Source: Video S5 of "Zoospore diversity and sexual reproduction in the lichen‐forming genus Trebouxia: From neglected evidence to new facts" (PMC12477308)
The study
The authors grow axenic cultures of four Trebouxia species, unicellular green microalgae that live as lichen photobionts, and follow their motile, flagellate cells alive under the light microscope to learn their role in the life cycle.

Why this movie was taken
It is part of the live observation of flagellate cells, here in T. angustilobata (strain SAG 2204). Three-week-old cells were suspended in liquid Bold's Basal Medium, and a 5 µL drop was placed on a thin layer of the same medium with agar on a slide, without a coverslip. Single panel, transmitted light, colour camera, cells unfixed; no stain or fluorescent marker is described for these recordings, so colours are not reporters. Magnification up to 400×. The printed bar reads 200 pixel, with no conversion to µm; no clock is printed, and frame interval and duration are not stated.

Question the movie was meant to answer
How do the flagellate cells of this species behave over time in a live, unfixed culture?

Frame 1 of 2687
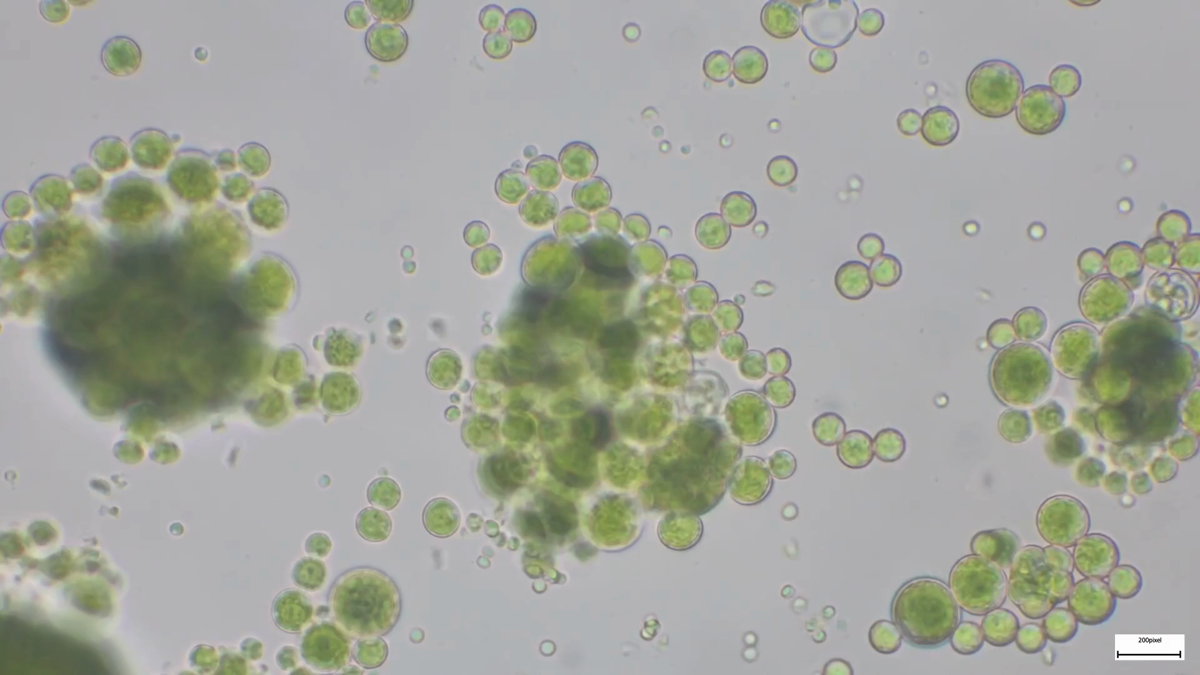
Trebouxia lives mostly as a walled, non-motile sphere, largely filled by a single lobed chloroplast whose chlorophyll provides the natural contrast here. From other work, a mature cell divides its contents inside the mother wall and releases either walled spores or naked zoospores that swim with two flagella. Flagellate cells can also act as gametes: in T. lynniae they carry half the DNA of mature cells, as cited in PMC12835649. Whether these cells disperse, settle and build a wall, or pair and fuse is what the live recording can test.

The most unusual cell lies free, just off the upper right flank of the central aggregate. Its plump, pale green body is drawn out at both ends and edged along one side by a dark crescent, a shape unlike the round walled cells and broader than a slender swimmer. It could be two gametes already partly joined, or one large flagellate cell seen obliquely.

Around it the culture is an asynchronous mix: large cells with granular chloroplasts, much smaller, probably younger spheres, and thick clumps. In the lower right cluster one cell has partitioned contents, like a sporangium. A clear-walled sphere on the central aggregate's right flank and a cell beside the right-hand aggregate hold pale granular bodies, spores or a degenerating protoplast. A clear sphere at the upper edge is probably a spent wall. Small slender bodies lie free, but one frame cannot show swimming.

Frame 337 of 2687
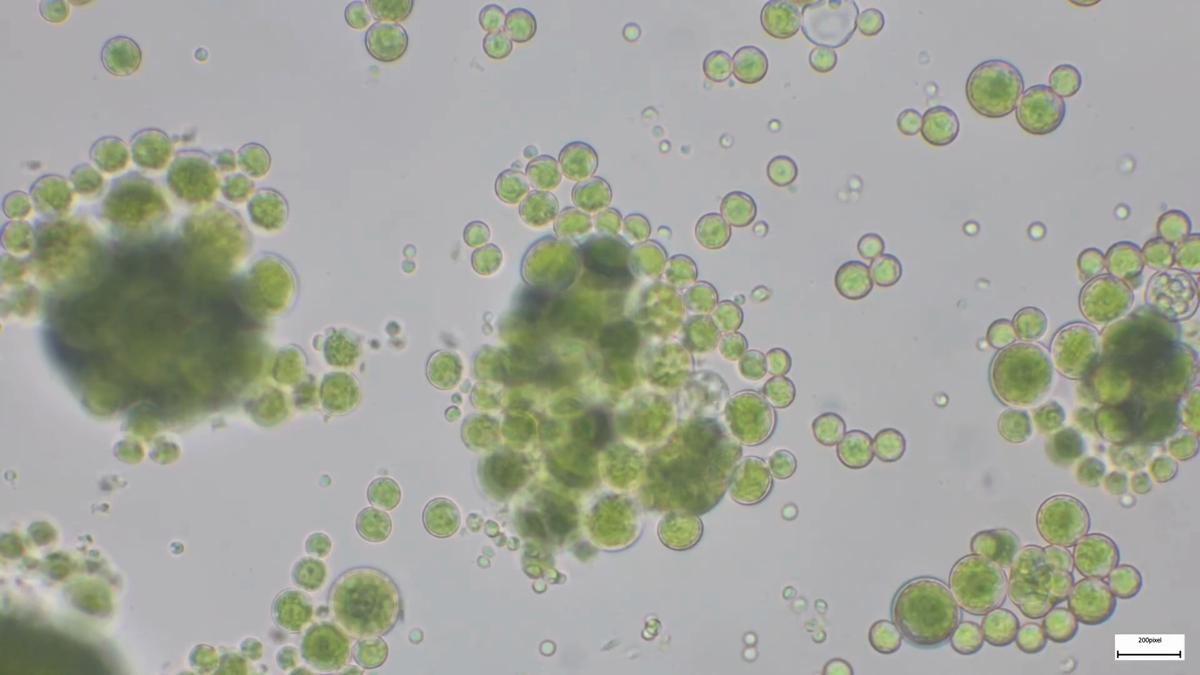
Naked flagellate cells are swimming through the liquid film while the walled population stays where it was. Single slender bodies follow smooth paths, advancing roughly a body length or more every five frames, while tiny free spheres nearby hardly shift. That contrast argues for flagellar propulsion over drift, although flagella are not resolved on them.

The two-tipped body off the central aggregate's upper right flank behaves differently. It stays in one small area, rocking and turning, and keeps its dark crescent and drawn-out ends throughout. Its outline covers more than half as much again as a typical swimmer's, which fits two gametes joined before the recording began, though one unusually large cell is possible.

Below the left aggregate, one dark, slender cell stays beside two small pale bodies, tumbling between narrow and rounded outlines, as a loosely held cell would. An isolated small sphere there is struck early on: a swimmer arrives on top of it, glances off, and leaves the sphere displaced and turned, with a dark sector of its own contents now at its edge. That was a collision, not mating.

Inside the clear sphere on the central aggregate's right flank, the contents churn continuously, so it probably still encloses motile cells, or jostling debris. The sporangium-like cell remains intact.

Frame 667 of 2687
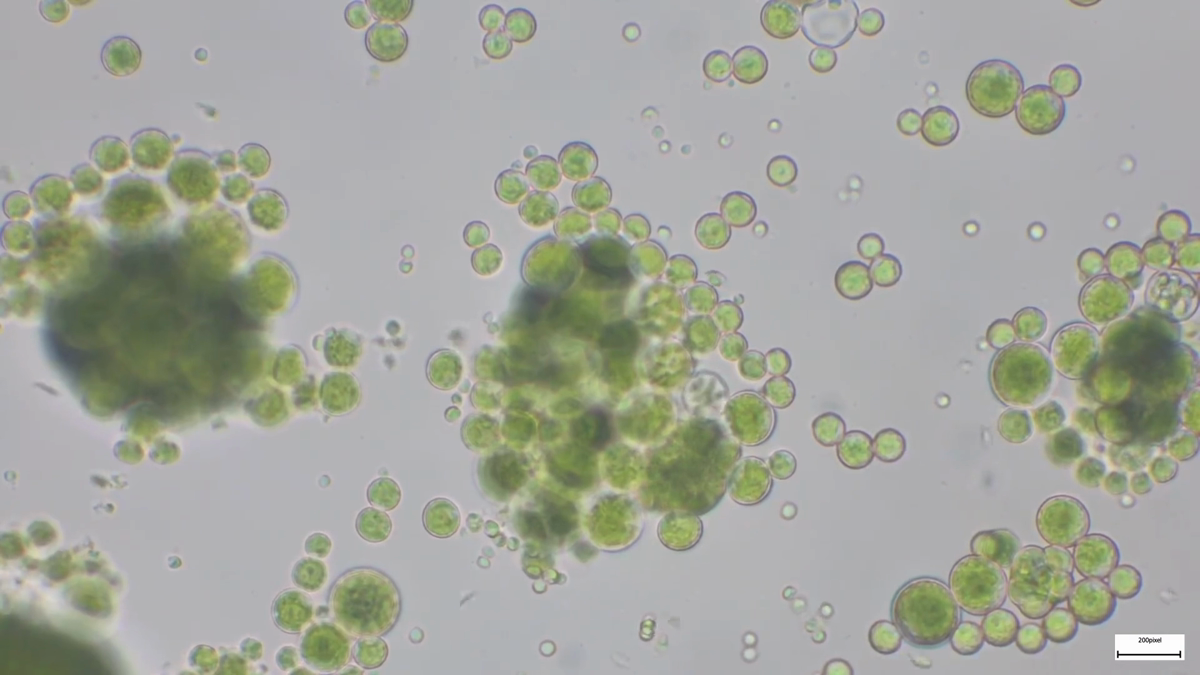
The two-tipped body off the central aggregate's upper right flank now shows its parts more clearly, as two gametes joined side by side would. From around frame 480 it turns so that a dark, slender spindle is seen along one side, its tips reaching past a rounder green lobe. The two parts stay together at every moment while the whole body creeps about two swimmer lengths toward the neighbouring walled cells, far slower than the free swimmers. Weak or opposed flagellar beating would explain slow travel, but passive drift is possible. A single twisted cell with a thick edge is the main alternative; the first contact lies outside the recording.

Beneath the left aggregate, the dark, elongated cell beside the loose group is probably one resident, not a series of visitors: it turns and shifts around its two small companions but is there throughout. No contact in that group gives a larger cell.

Other slender cells come and go around the left aggregate and below the central one. The isolated sphere keeps its dark sector as it shifts slightly, as one asymmetric cell would. The sporangium-like cell has not opened, while the contents of the clear sphere keep churning.

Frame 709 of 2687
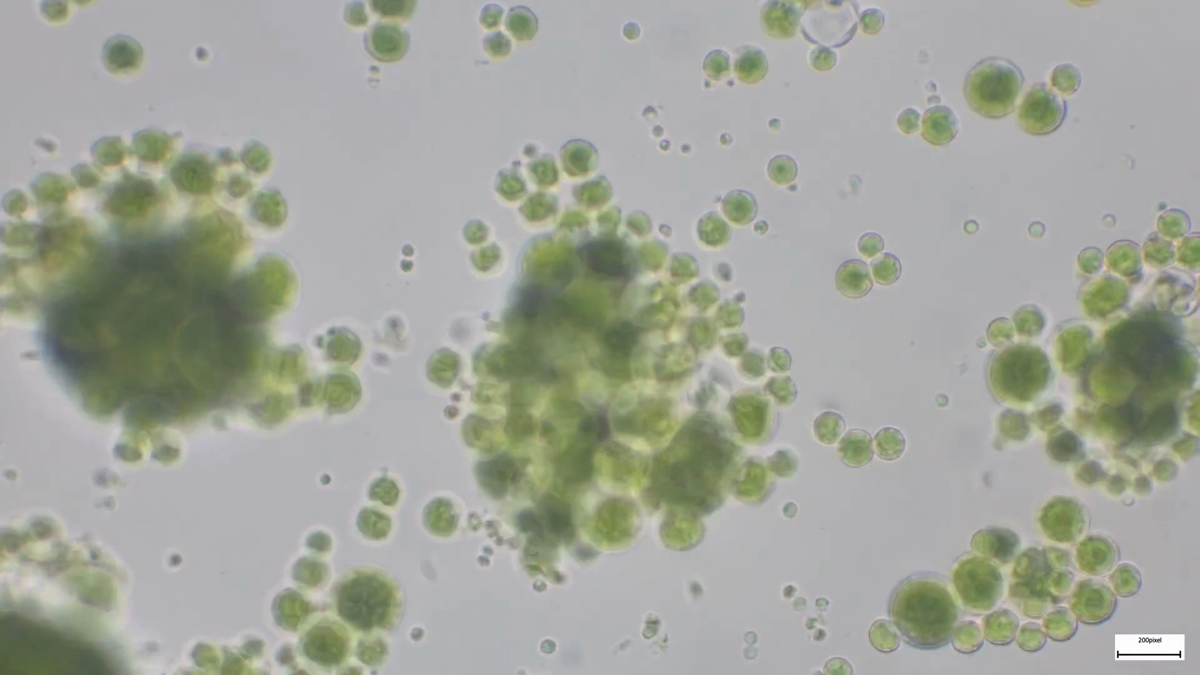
The two-tipped body off the central aggregate's upper right flank, probably a joined gamete pair, reaches the closest point of its slow approach to the neighbouring walled cells and stays in one piece. Its dark spindle still spans a round green lobe at the start; it then turns, so that it looks like a simple oval just before defocus hides its parts. The change of outline at that moment is turning and focus, not completed fusion.

Flagellate cells are also swimming in the open water between the right-hand aggregate and the sporangium-like cell's cluster. Slender bodies turn up there at changing positions, while the small spheres nearby hold still. None is seen docking.

The walled cells show no developmental change. Their sudden darkening and loss of bright rims at the end occurs across the whole field at once, so it is a refocus, not a chloroplast response. The sporangium-like cell keeps its partitioned contents and shows no sign of opening.

Many tiny free spheres that looked pale now look dark, so pale versus dark partly reflects depth and cannot by itself separate settled cells from swimmers. Movement remains the better criterion.

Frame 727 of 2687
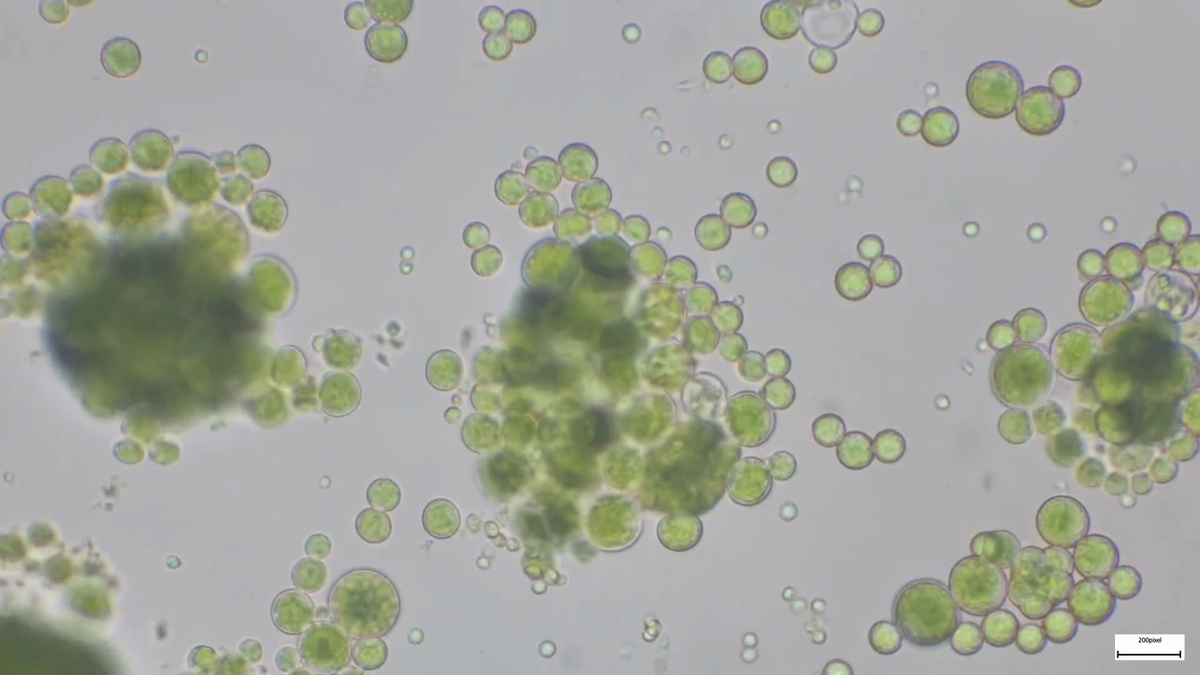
The walled cells do not visibly change stage over this short interval. Their rims sharpen and most tiny spheres turn from dark to bright together, so another refocus accounts for the change, confirming that tone cannot identify settled cells.

The probable gamete pair off the central aggregate's upper right flank comes back into focus still as one body, now seen as a rounded oval. It has neither separated nor rounded up permanently; its changing outline at this moment mostly reflects the angle of view.

The sharper view also shows the population's life-cycle mix. The clear-walled sphere on the right flank of the central aggregate holds granular contents that keep changing place, which a spent wall would not; enclosed motile cells or jostling debris are possible. The body beside the right-hand aggregate has a distinct wall around several pale bodies; with so little chlorophyll it may be degenerating, though spores are not excluded. The sporangium-like cell stays intact and partitioned.

Near the right-hand aggregate, a slender body appears briefly beside one small walled cell, and another shifts slightly beside a large one, consistent with continued swimming. A blurred smudge below them holds its place, so not every elongated body is a swimmer. No release is seen.

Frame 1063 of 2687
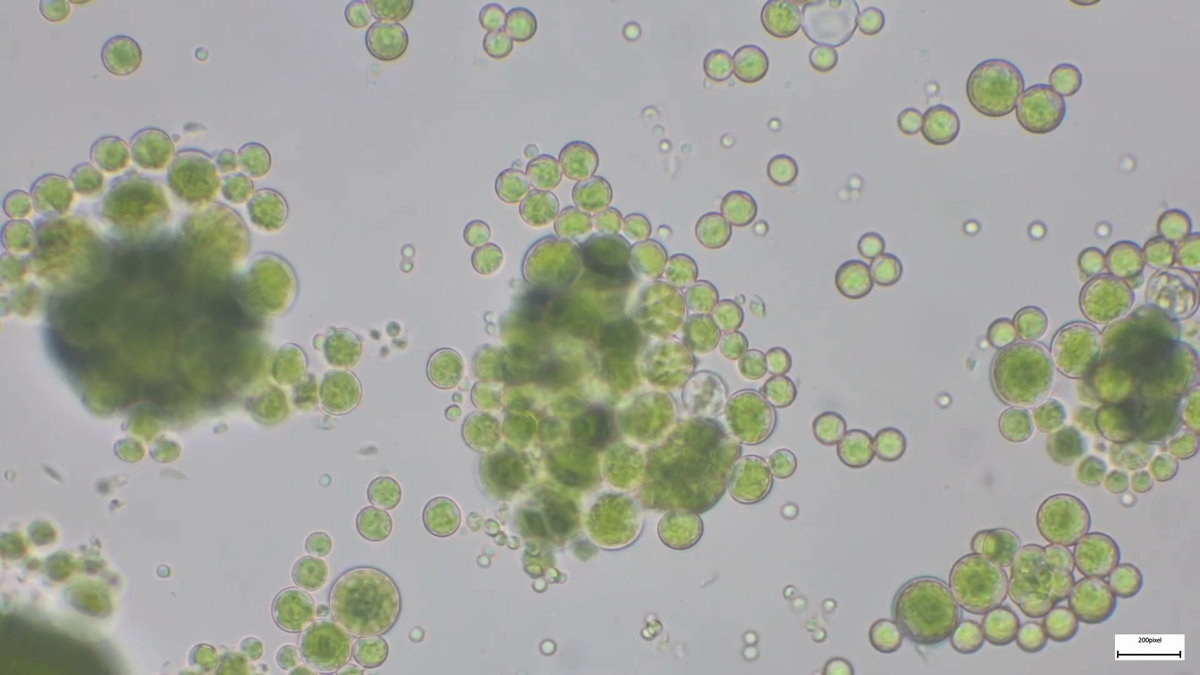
The probable gamete pair off the central aggregate's upper right flank travels back outward and shows its two-part form again. First seen as an oval with one pointed end, it turns by about frame 920 so that a long dark spindle lies across a round green lobe, with tips drawn out in opposite directions, one as a fine tail. The parts stay attached during roughly two swimmer lengths of slow travel. This is what two laterally joined, wall-less gametes would look like, though one twisted cell cannot be excluded and no flagellum is clearly resolved. Nearby walled cells hold still, so bulk flow cannot explain the return.

Other flagellate cells still swim singly, with much of the activity beneath the left aggregate, where slender bodies occupy new places at each moment. The crowding could mean recent release from a hidden source, retention near surfaces, or more cells entering focus.

In the loose group there, one dark cell swings around two small companions, sometimes slender and sometimes round, but never leaves; it is probably held by a flagellum or sticky material. The isolated sphere makes one short shift early, then largely stops. The sporangium-like cell stays closed.

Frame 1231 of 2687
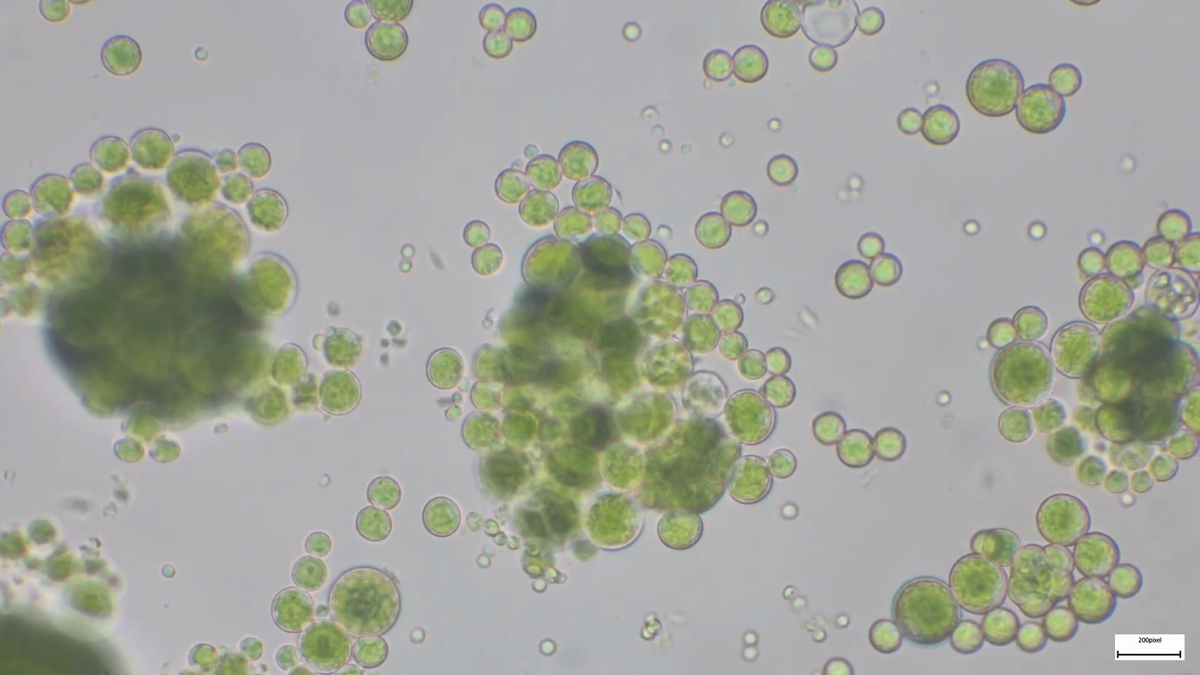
The probable gamete pair off the central aggregate's upper right flank rounds up. At the start a dark spindle still runs along a green lobe; between about frames 1090 and 1140 the drawn-out ends are taken in and one sphere, with an even rim and a single green interior, is left. Slight corners return by the end, so rounding is not quite complete. This sequence is what late plasmogamy would produce, as two wall-less gametes merge into one cell held round by surface tension. A single large flagellate cell settling, or a pair turning end-on, would look similar, and only a lasting round shape can exclude the latter.

Beneath the left aggregate, one tethered cell accounts for most of the changing outlines in the small group: it turns continuously between narrow and round views beside its two pale companions. A second swimmer passes close late in the interval and leaves.

Other swimmers range off the aggregate's right flank and into the gap beside the central aggregate. The contents of the clear sphere churn and those of the pale-bodied cell shift more slowly, without focus change; nothing escapes. The other walled cells, including the sporangium-like one, show no stage change.

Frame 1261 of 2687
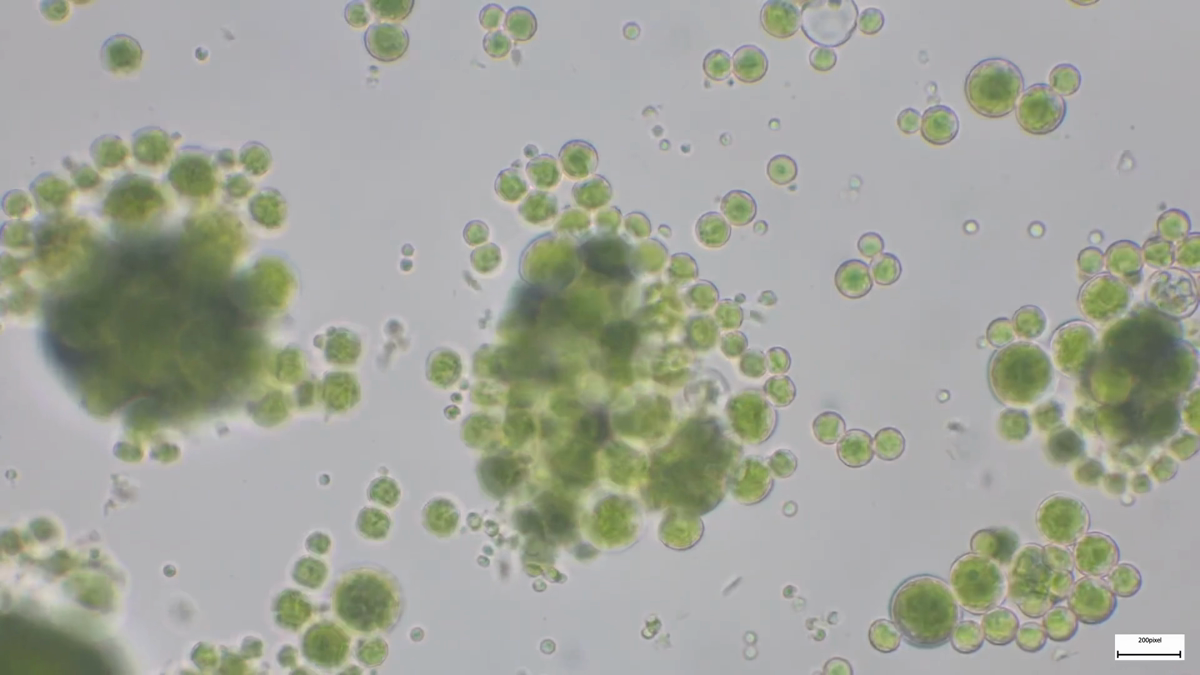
The rounded cell off the central aggregate's upper right flank, probably two merging gametes, keeps a compact outline with only faint corners. It does not spring back to the spindle-and-lobe form, which supports merging over a brief end-on view, although this interval is short.

Flagellate cells are swimming actively in the open water between the central and right-hand aggregates. Slender bodies occupy new positions around one tiny free sphere at almost every moment, while that sphere and the neighbouring three-cell chain stay put, supporting self-propulsion over drift. Two bodies may lie close together there near the end, but motion blur, overlap or a brief encounter could explain this as well as pairing.

By the end, slender bodies are also visible off the central aggregate's right flank and in the water below it. The walled cells lose their sharp rims together at that moment, so a focus shift may reveal swimmers at another depth rather than a real rise in number.

The tethered cell beneath the left aggregate is still in place with its companions. The sporangium-like cell shows no opening, so the swimmers' origin remains unresolved.

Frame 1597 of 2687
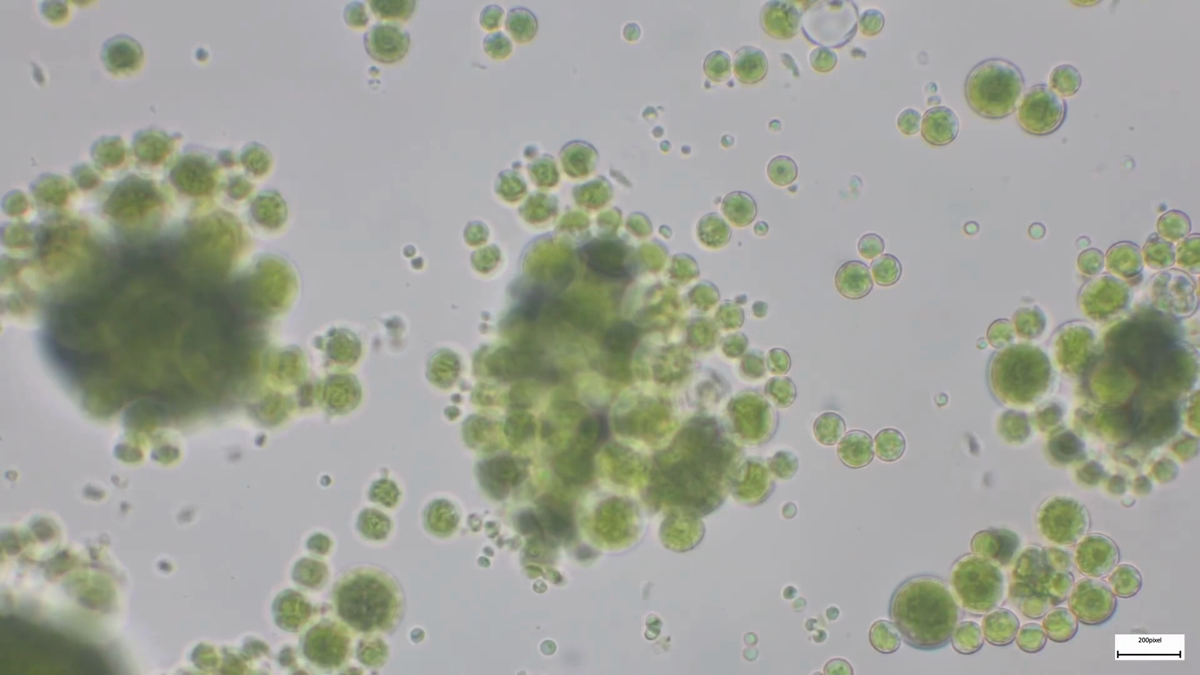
The probable fusion product off the central aggregate's upper right flank settles into a round cell. Slight corners persist at first, then the outline becomes an even circle about as wide as a swimmer is long, with one mottled green interior. The drawn-out ends do not return, so the earlier rounding was not just a passing angle of view. It creeps slowly rather than swimming.

Other flagellate cells now cross most of the liquid film along smooth, nearly straight or gently curved paths hundreds of pixels long, several swimmer lengths at a time, while walled cells stay put. A focus change may add to the apparent spread.

Just under the left aggregate, a tiny dark body stays still, then for about four sampled moments around frame 1530 a second small body lies against it. One of the two soon goes, leaving a single small rounded body near which swimmers pass. Neither becomes a lasting pair; a nudge or replacement fits better than mating.

The loose group farther below keeps its tethered cell, and a pale cluster on the aggregate's right flank loses its elongated outline, consistent with turning in place. The sporangium-like cell remains closed.

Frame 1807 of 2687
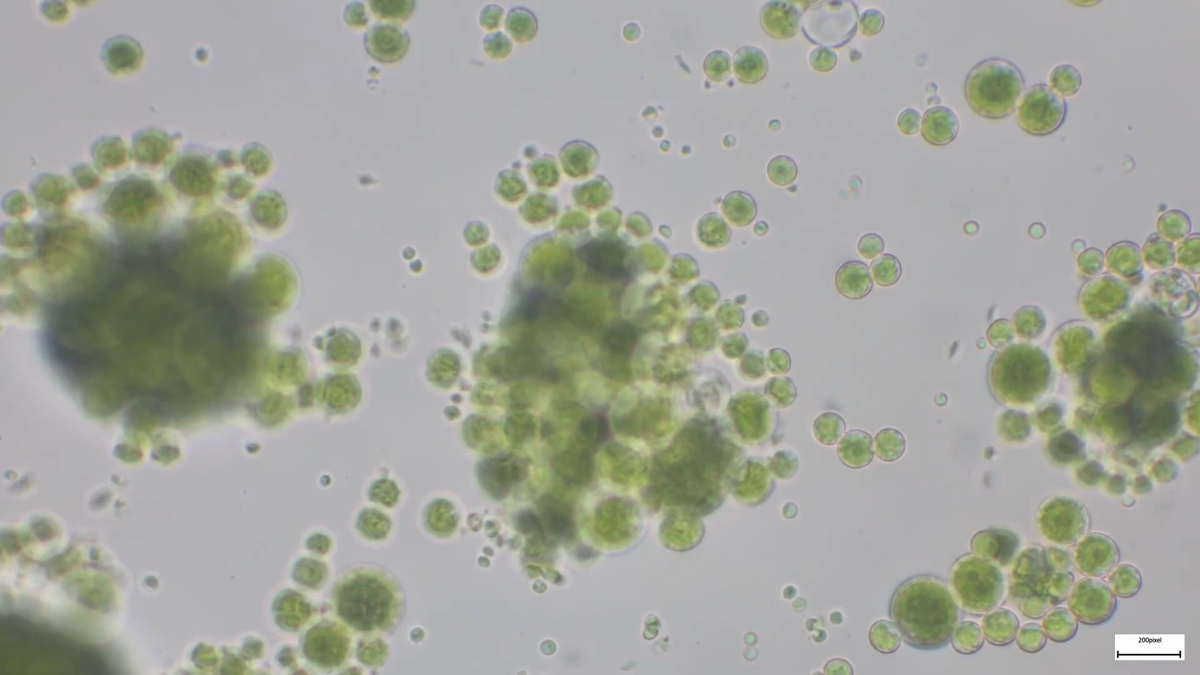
The round cell off the central aggregate's upper right flank, probably two fused gametes, stays round and undivided. It creeps within a small area and shows neither drawn-out ends nor a second part, as expected after cell fusion; whether the nuclei have fused or a wall is forming cannot be seen.

Beneath the left aggregate, one slender cell is almost always present beside two small pale bodies, its angle and outline changing as it turns. Its constant presence fits one loosely held cell rather than a series of visitors. A second swimmer lies close by around frame 1737 and others pass, but none joins it.

The small dark body just under the aggregate shows no growth, and the blurred neighbour beside it is soon gone. Both it and the isolated sphere farther down creep a short way in roughly the same direction, then nearly stop, while a neighbouring free sphere stays fixed. Weak attachment with passive jostling is more likely than swimming.

Slender swimmers also appear in open water near all three aggregates. The walled cells do not change stage, and the sporangium-like cell remains closed.

